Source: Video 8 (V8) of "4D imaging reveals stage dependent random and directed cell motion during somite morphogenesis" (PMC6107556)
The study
The authors dissect explants from HH14/15 transgenic chick embryos in which all cells carry membrane-bound GFP. Somites with their flanking tissues are embedded in agarose and medium at 37 °C and filmed live by two-photon microscopy, to measure cell number, size, division and movement at early, mid and late somite stages.

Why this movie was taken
It is the late-stage member of a set of three tracked somites (early, mid, late). Late means stages SIX–SXI, when a myotome layer is present; tracking was done in the dermomyotome region. It is a single panel of denoised, Z-aligned slices. Contrast is inverted, so GFP-labelled membranes look dark and cell interiors lighter. Coloured lines are computed cell tracks, with colour giving time from blue (early) to red (late). Stacks were taken at 20 min intervals; no clock is printed. The scale bar has no printed value (20 µm in the related figure). Orientation is not labelled.

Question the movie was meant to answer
How do individual cells in this region of a late-stage somite move, in what directions and how fast?

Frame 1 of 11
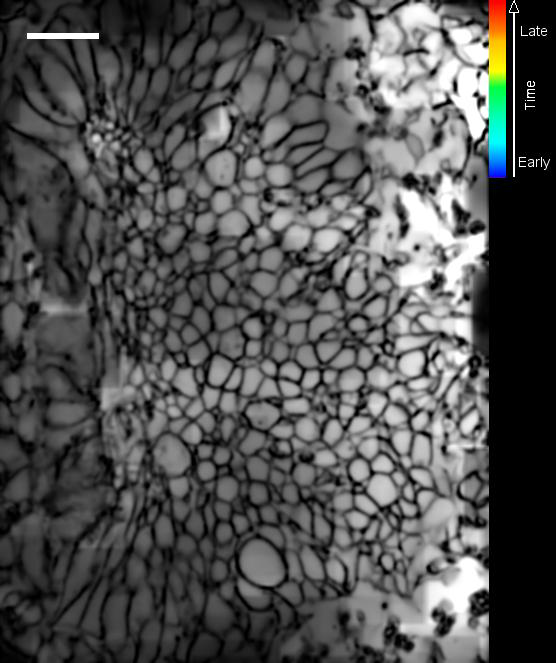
This is a late-stage chick somite, about ten or eleven somites older than the newest one. By this stage a somite is no longer a simple epithelial ball: in chick embryos its ventral part has loosened into sclerotome, while its dorsal part persists as the dermomyotome, a pseudostratified sheet that supplies dermal and muscle precursors, with myotome forming beneath. Dermomyotome progenitors undergo interkinetic nuclear migration (PMC4730126), so nuclear movement, growth, division and departure of cells can all displace neighbours. The experiment asks how far, how fast and in which directions individual cells move within this sheet.

Membrane GFP outlines a tightly packed sheet whose central cells show small polygonal profiles, as expected if the plane cuts across their long axes. On one flank, elongated cells converge on a cluster of tiny profiles, with a second such patch farther along and thin, flattened profiles between them. A depth series of a late somite from this study has the same layout, so these are probably the inturned lips of the dermomyotome with early myotome cells between. The opposite, bright flank is probably the space beneath the surface ectoderm: it is poor in membrane, holds scattered dark clumps, and shows ectoderm-like outlines at its outer corner. The largest round profile could be a mitotic cell, but one frame cannot establish that. No tracks are drawn yet.

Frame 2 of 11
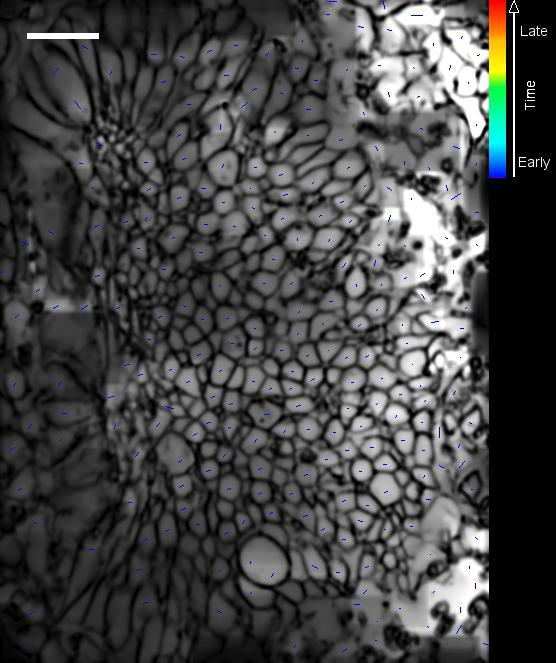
Over this first interval, probably one 20 min step, the dermomyotome cells are carried together rather than migrating. Nearly the whole field, flanks included, shifts the same way by about 0.7 µm if the bar is 20 µm, somewhat more on the flank away from the ectoderm. The shared slant of the tracks, in tissues of different kinds, points mainly to residual drift of the explant or its alignment. Once that is discounted, small groups of cells move only about 0.2 µm relative to each other, and recognisable central groups keep the same neighbours, as expected of a sheet held together by cell-cell adhesion.

Cells do change in cross-section. Near the ectoderm-facing flank, several elongated profiles broaden, and a larger profile appears where only small fragments lay before. Cell bodies shifting along the apicobasal axis could do this, as could a slight change of focal depth. The few longer tracks lie mainly in the bright space beneath the ectoderm, where few cell outlines can be followed, so they are weak evidence of faster cells. The largest round cell remains round and shows no cleavage, so mitosis is still unproven.

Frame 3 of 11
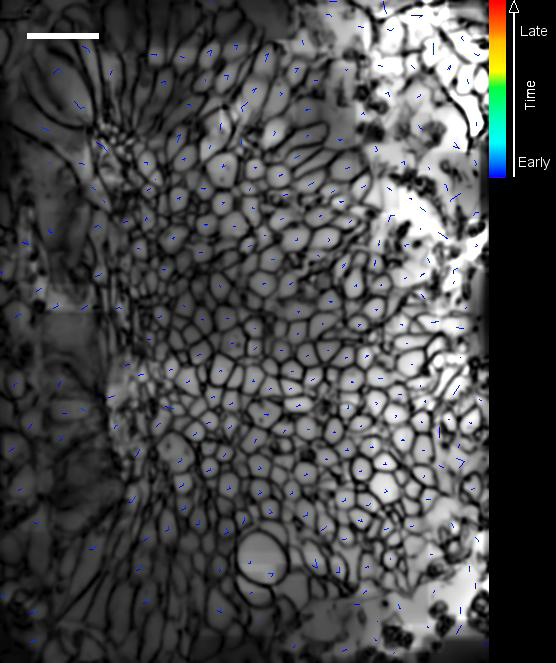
The dermomyotome's centre is carried slightly back while its end regions are drawn inward. Central tracks bend sharply, but neighbouring cells bend together: the central sheet returns by about 0.2 µm if the bar is 20 µm, whereas cells toward both ends move about 0.7 µm toward the middle. The hooks therefore mostly record a shared reversal, probably of the explant, with a slight in-plane compression of the tissue, and they do not show that individual cells lack persistence. Relative to one another, groups of cells move only about 0.2 µm, and the same polygonal neighbours remain in contact, as in a cohesive epithelium.

One profile changes much more. Beside the largest round profile, a small polygon is replaced by one about 10 µm across. A swelling cell, a cavity opening, or a wider level of a cell entering the plane could each explain this.

The elongated cells near the ectoderm-facing flank keep their arrangement with modest changes in outline. Beyond them, tracks in the cell-poor space are longer but cannot be tied to cells. The largest round profile still shows no cleavage, and its size, more than twice the width of most neighbours, leaves a cavity or abnormal swollen cell as alternatives to mitosis.

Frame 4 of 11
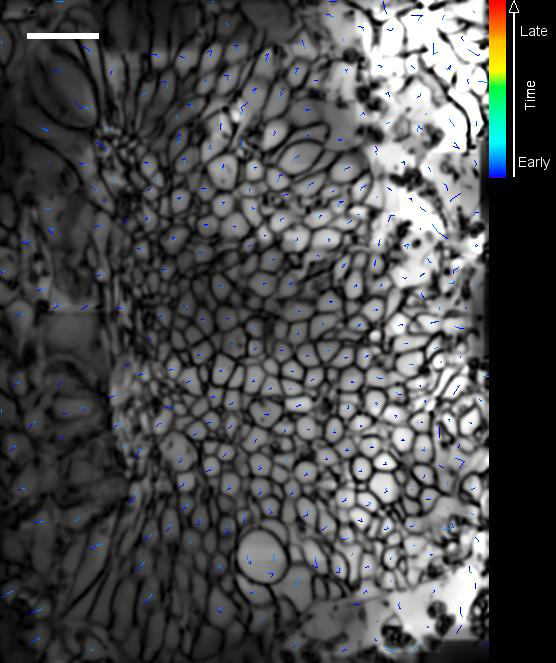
One cell among the elongated profiles near the ectoderm-facing flank has broadened sharply in this plane, while most of the dermomyotome sheet holds its arrangement. Its narrow spindle has become a large oval, and the cell beside it is now a thin crescent curved around it. Because adjoining cells bend to fit while those a few diameters away barely change, local bulging is more likely than a whole-plane focus shift. The cell's nucleus may have moved into this level, or it may be starting to round for mitosis; no cleavage is visible to decide.

Central cells shift together by only about 0.3 µm, if the bar is 20 µm. Tissue on the flank away from the ectoderm moves farther the same way, close to 1 µm, so it is carried toward the middle and the whole field closes up by about 1%. That is shared deformation, perhaps of the explant, more than movement of separate cells.

The profile that expanded beside the largest round one persists, now about 12 by 11 µm. The largest round profile is also undivided through another interval, probably 20 min, which modestly favours a cavity or swollen cell over mitosis.

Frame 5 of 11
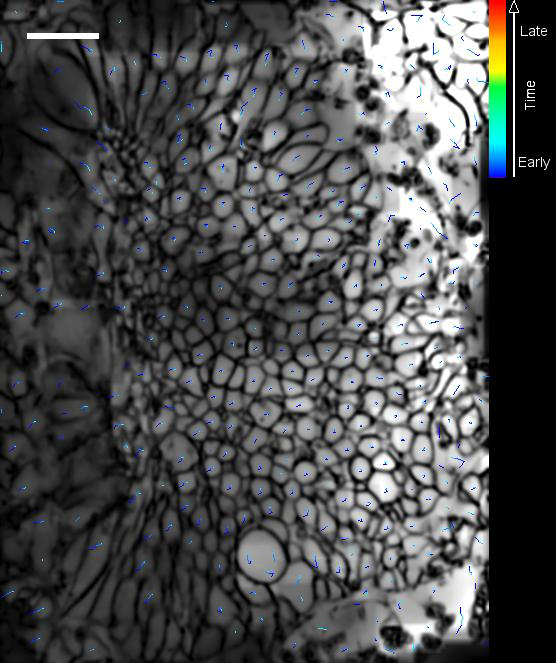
The dermomyotome stays a cohesive sheet with almost no net displacement, about 0.2 µm if the bar is 20 µm, and the swelling near the ectoderm-facing flank has partly relaxed. The broadened oval cell is slightly slimmer, while the neighbour it had squeezed into a crescent has widened, so the two seem to be trading space in this plane. A cell rounding for mitosis should become rounder and then cleave. This one does neither, so a nucleus or cell body shifting along the apicobasal axis is the likelier cause, although a small focus change could contribute.

Central cells keep recognisable neighbours, and no neighbour exchange accompanies the local change.

The second large profile, beside the largest round one, grows again to about 15 by 12 µm and presses into the small cells around it, so its expansion continues while the rest of the sheet is still. The largest round profile remains undivided after about 80 min, if frames are 20 min apart. That is long for a normal mitosis, so a cavity or swollen cell is now favoured. Three tracks lie inside its single outline, so tracking there does not follow one cell reliably.

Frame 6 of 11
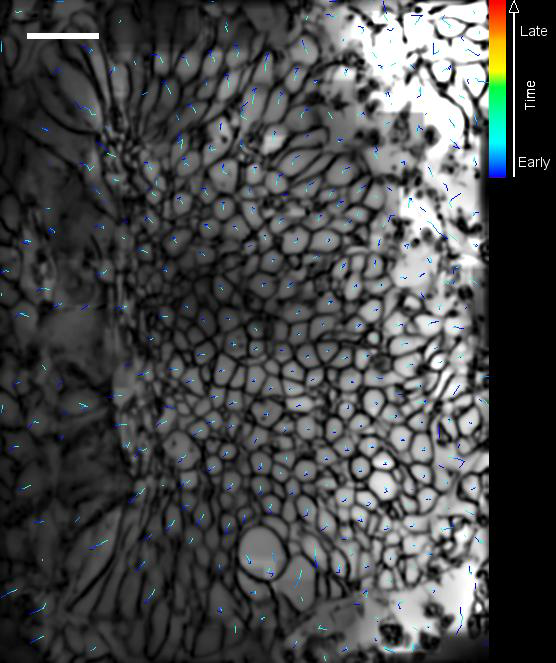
The dermomyotome and the tissue around it are drawn together in one of the largest shared steps so far. If the bar is 20 µm, both end regions move about 0.8–1 µm toward the middle and the central cells about 0.4 µm. The displacement falls off evenly with distance, as it would if all the tissue shrank by about 1.4% in both directions, so the quieter centre is where the inward movements meet and need not be specially anchored. The same inward trend was present in earlier intervals. Explant compaction or a change in curvature would fit, as would contraction within the tissue; nothing here reports force or adhesion.

The cell that had broadened slims further without dividing, which supports a reversible cell-body shift. On the flank away from the ectoderm, a broad oval profile gives way to several slender, converging ones, probably because the plane now cuts the curved lip at another level. Within the sheet, a round, densely labelled body about 4 µm across now stands out between cells; it could be a fragment of a dying cell, but no marker tests that.

The largest round profile remains undivided, and its expanding neighbour still grows slightly.

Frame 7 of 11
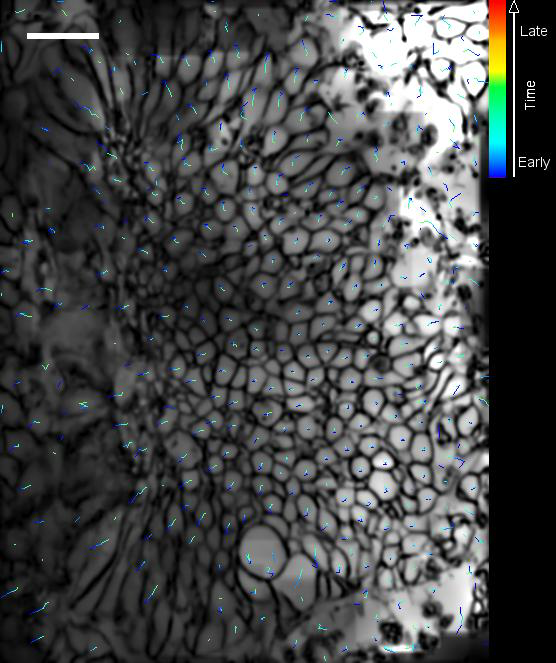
The whole field continues to close up slowly, with the dermomyotome's elongated cells near the ectoderm-facing flank carried another half micrometre or less toward the middle, if the bar is 20 µm. Their tracks are straightening into short runs. Central cells are not fixed: they move together by about 0.3 µm in the same direction as before, while keeping the same neighbours. Persistent, shared motion over successive intervals argues against random jostling in either region. A nearly even shrinkage of about half a percent accounts for most of it, as expected from slow deformation of the explant or from contraction spread through the tissue.

Two cells at the edge of the elongated group now show complete outlines, one teardrop-shaped and one broad, where membranes were poorly resolved before. Their bodies may have shifted into this plane, but a slight focus change is at least as likely. The cell that bulged earlier is a little slimmer, with no cleavage. The second large profile has reached nearly the area of the first. The largest round profile is also undivided after about two hours, if frames are 20 min apart, which strengthens the case for a cavity or swollen cell.

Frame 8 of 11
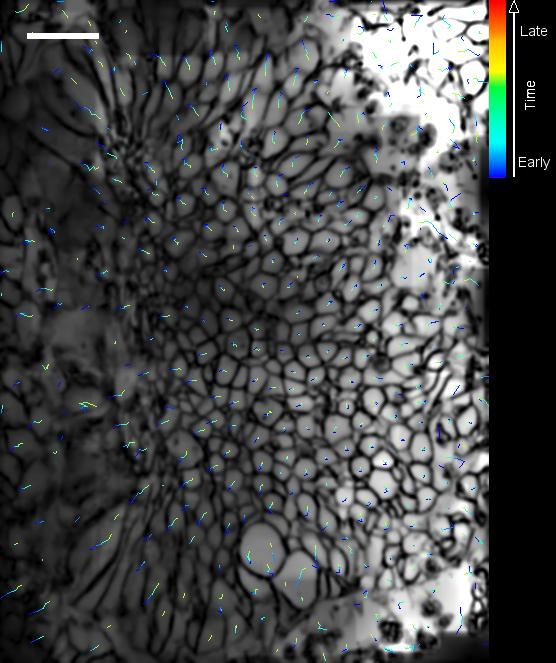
One cell in the central sheet, toward the ectoderm-facing side, starts to round up. Its profile was a steady small oval until the last interval and now roughly doubles in area, to about 7 µm across if the bar is 20 µm, pressing against its neighbours. Rounding for mitosis would do this, as would a cell body moving into the plane.

Around it the dermomyotome continues its slow shared deformation, closing up by a little over half a percent. If steps are 20 min, the longest clear tracks in the elongated group span only about 5 µm in nearly two and a half hours, against roughly 2 µm in the centre. Cells share direction with no visible neighbour exchange, so they look carried with the tissue and do not appear to crawl individually; explant settling remains possible.

Between the elongated cells and the sheet, the patch of tiny profiles looks slightly more extensive; these could be narrow cell ends entering the plane, or fragments of dying cells.

The cell that bulged earlier is little changed. The largest round profile remains undivided, and its neighbour, which has enlarged over several intervals, is rounder and now about as large. Two such adjacent profiles favour swelling or cavities over mitosis.

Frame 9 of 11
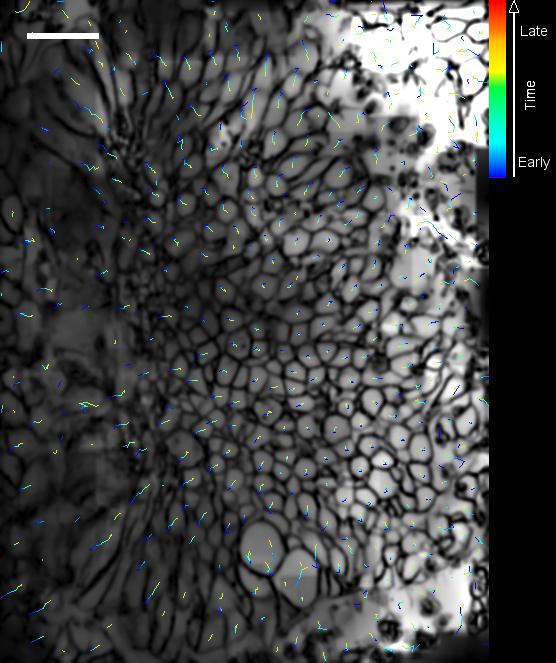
The dermomyotome is almost still over this interval: both the centre and the elongated cells near the ectoderm-facing flank move only about 0.1 µm, if the bar is 20 µm. The pause is shared by the whole field, so whatever draws the tissue together acts in bouts or is uneven in time. One track among the elongated cells gains a long step, but the membranes around it do not move with it, so it probably reflects where the tracker placed the centre of a changing profile. Central cells keep their neighbours after about 2 h 40 min, if frames are 20 min apart, as expected of an adherent sheet.

The central cell that began rounding last time is still enlarged, with smooth convex borders and undivided. That fits a cell entering mitosis, although a cell body resting in this plane would look alike.

The cell that bulged earlier is also undivided. The patch of tiny profiles does not clearly enlarge. Both oversized profiles persist at similar size; straight brightness steps cross them and are probably processing seams, not division membranes. Profiles change most in the bright space beneath the ectoderm, where they cannot be linked confidently to migrating cells.

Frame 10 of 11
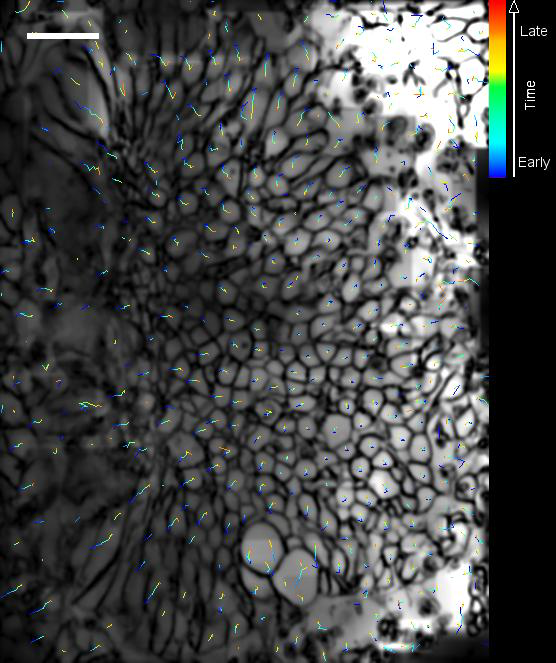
The dermomyotome cells hardly move sideways in this interval, only about 0.1–0.3 µm if the bar is 20 µm, yet profiles change across the sheet. Between the elongated cells and the centre, some of the tiny profiles give way to broader ovals with complete outlines, while the tracks around them gain little. Because patterns alter in many places at once without displacement, a slight change in the level being viewed is the likelier cause, though cell bodies shifting along the apicobasal axis of this pseudostratified sheet could add to it. Whether the tiny profiles are narrow cell ends or fragments of dying cells stays open.

The rounded central cell is now at its largest, about 8–9 µm across and undivided, at least 40 min after it was first seen enlarged. Mitotic rounding remains a good candidate, but it needs a division to confirm it.

Other central cells keep their neighbours. The longest new track segments lie in the bright space beneath the ectoderm, where linking is least reliable. The earlier bulged cell remains undivided, as do both oversized round profiles after about three hours, if frames are 20 min apart. The straight brightness step is strongest in the original one, now the smaller of the pair, and is probably a processing seam.

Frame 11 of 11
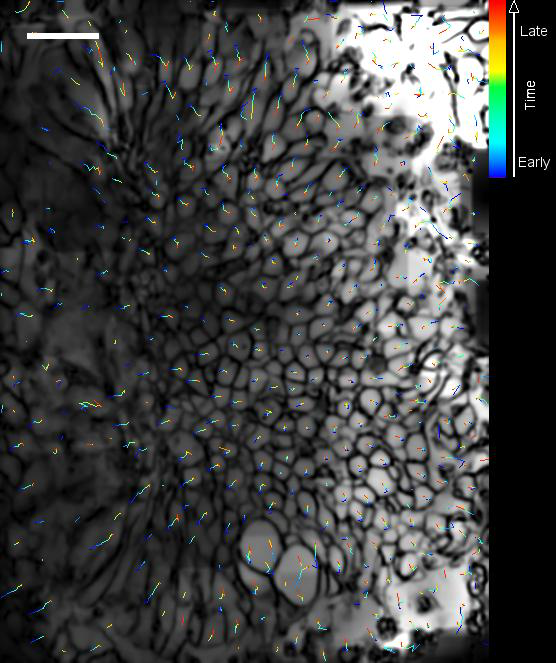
The dermomyotome is drawn together again after a pause. If the bar is 20 µm, the elongated cells near the ectoderm-facing flank move about 1.2 µm toward the middle and the opposite end about 0.6 µm, while central cells shift about 0.2 µm. Neighbours keep their contacts. The inward movement comes from several sides, so explant settling or contraction spread through the tissue fits better than a pull at one edge.

The central cell that had rounded up over the preceding intervals collapses in a single step, probably 20 min, from about 8–9 µm across to a group of small, blurred profiles. A mitotic cell dividing or leaving the plane would do this after a rounded phase of about 40 min or more. No clear daughter pair is visible, and profiles across the field changed too, so a shift of plane could contribute.

Both oversized round profiles remain undivided, so cavities or swollen cells still fit best. After about 3 h 20 min, central cells have travelled only about 1–3 µm, mostly the same way as their neighbours, and cells toward the margins about 4–7 µm inward. This looks like a cohesive sheet carried by slow tissue-wide compaction, with very little individual migration.

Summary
The dermomyotome of this late chick somite behaved as a cohesive epithelial sheet that was carried and slowly compacted as a whole. In other work, dermomyotome progenitors are pseudostratified and their nuclei shuttle apicobasally (PMC4730126), so cells can change cross-section without exchanging neighbours. Here, over about 3 h 20 min (assuming 20 min per frame), central cells kept their neighbours. The hooks in their tracks at frame 3 were a reversal shared by adjoining cells. From the first interval the whole field, flanks included, shrank almost evenly in both directions, by about 6–7% in total. It did so in bouts, strongest up to frame 6 and again at frame 11, with little change over frames 8–10. The centre moved least because inward movements met there. One spindle-shaped cell bulged by frame 4 (1 h) and then slimmed gradually without visible division, which fits a reversible shift of its cell body, although focus could contribute. A central cell rounded up from frame 8 and collapsed at frame 11, a candidate mitosis, but I saw no convincing cleavage. Force and adhesion are not reported by this movie.

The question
The movie answers it partly. If the bar is 20 µm, central cells ended about 1–3 µm from their starting points (median about 2 µm, net speed about 0.6 µm/h), in steps of roughly 0.1–0.7 µm per 20 min and mostly in a shared direction. Cells toward the margins moved about 4–7 µm inward, roughly 1.2–2 µm/h, with more than half of it before frame 6. Shared drift and even shrinkage explain most of this. Once they are removed, small groups of cells moved only about 0.1–0.3 µm per step relative to their surroundings, against about 0.6 µm in the early and mid-stage tracked movies analysed the same way, so the late sheet shows much less local rearrangement. Tracks in the bright space beneath the ectoderm and inside the oversized profiles are unreliable, axial movement is hidden in a single plane, and unlabelled orientation prevents assigning body-axis directions.

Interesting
First, the shrinkage spans dermomyotome and neighbouring tissue. The mid-stage movie shrinks similarly (about 8%), while the early one expands. Active contraction could do this, but so could explant compaction or changing curvature. I am fairly sure of the pattern and unsure of its cause. Embedded beads as fiducials, 3D tracking and myosin inhibition would separate these.

Second, a second oversized profile appears beside the first at frame 3, grows over the following frames and is the larger of the two by frame 10. Neither divides, so these may be fluid-filled cavities or swollen, stressed cells. I am fairly sure of the enlargement in this plane but not of their identity. Nuclear, viability and extracellular dextran labels, with full stacks, would tell.

Third, the central cell that rounds to about 8–9 µm over frames 8–10 and breaks into small profiles at frame 11 may be a division out of the plane. A passing cell body or a focus change could look alike, so my confidence is moderate to low. A chromatin label and full stacks would decide.

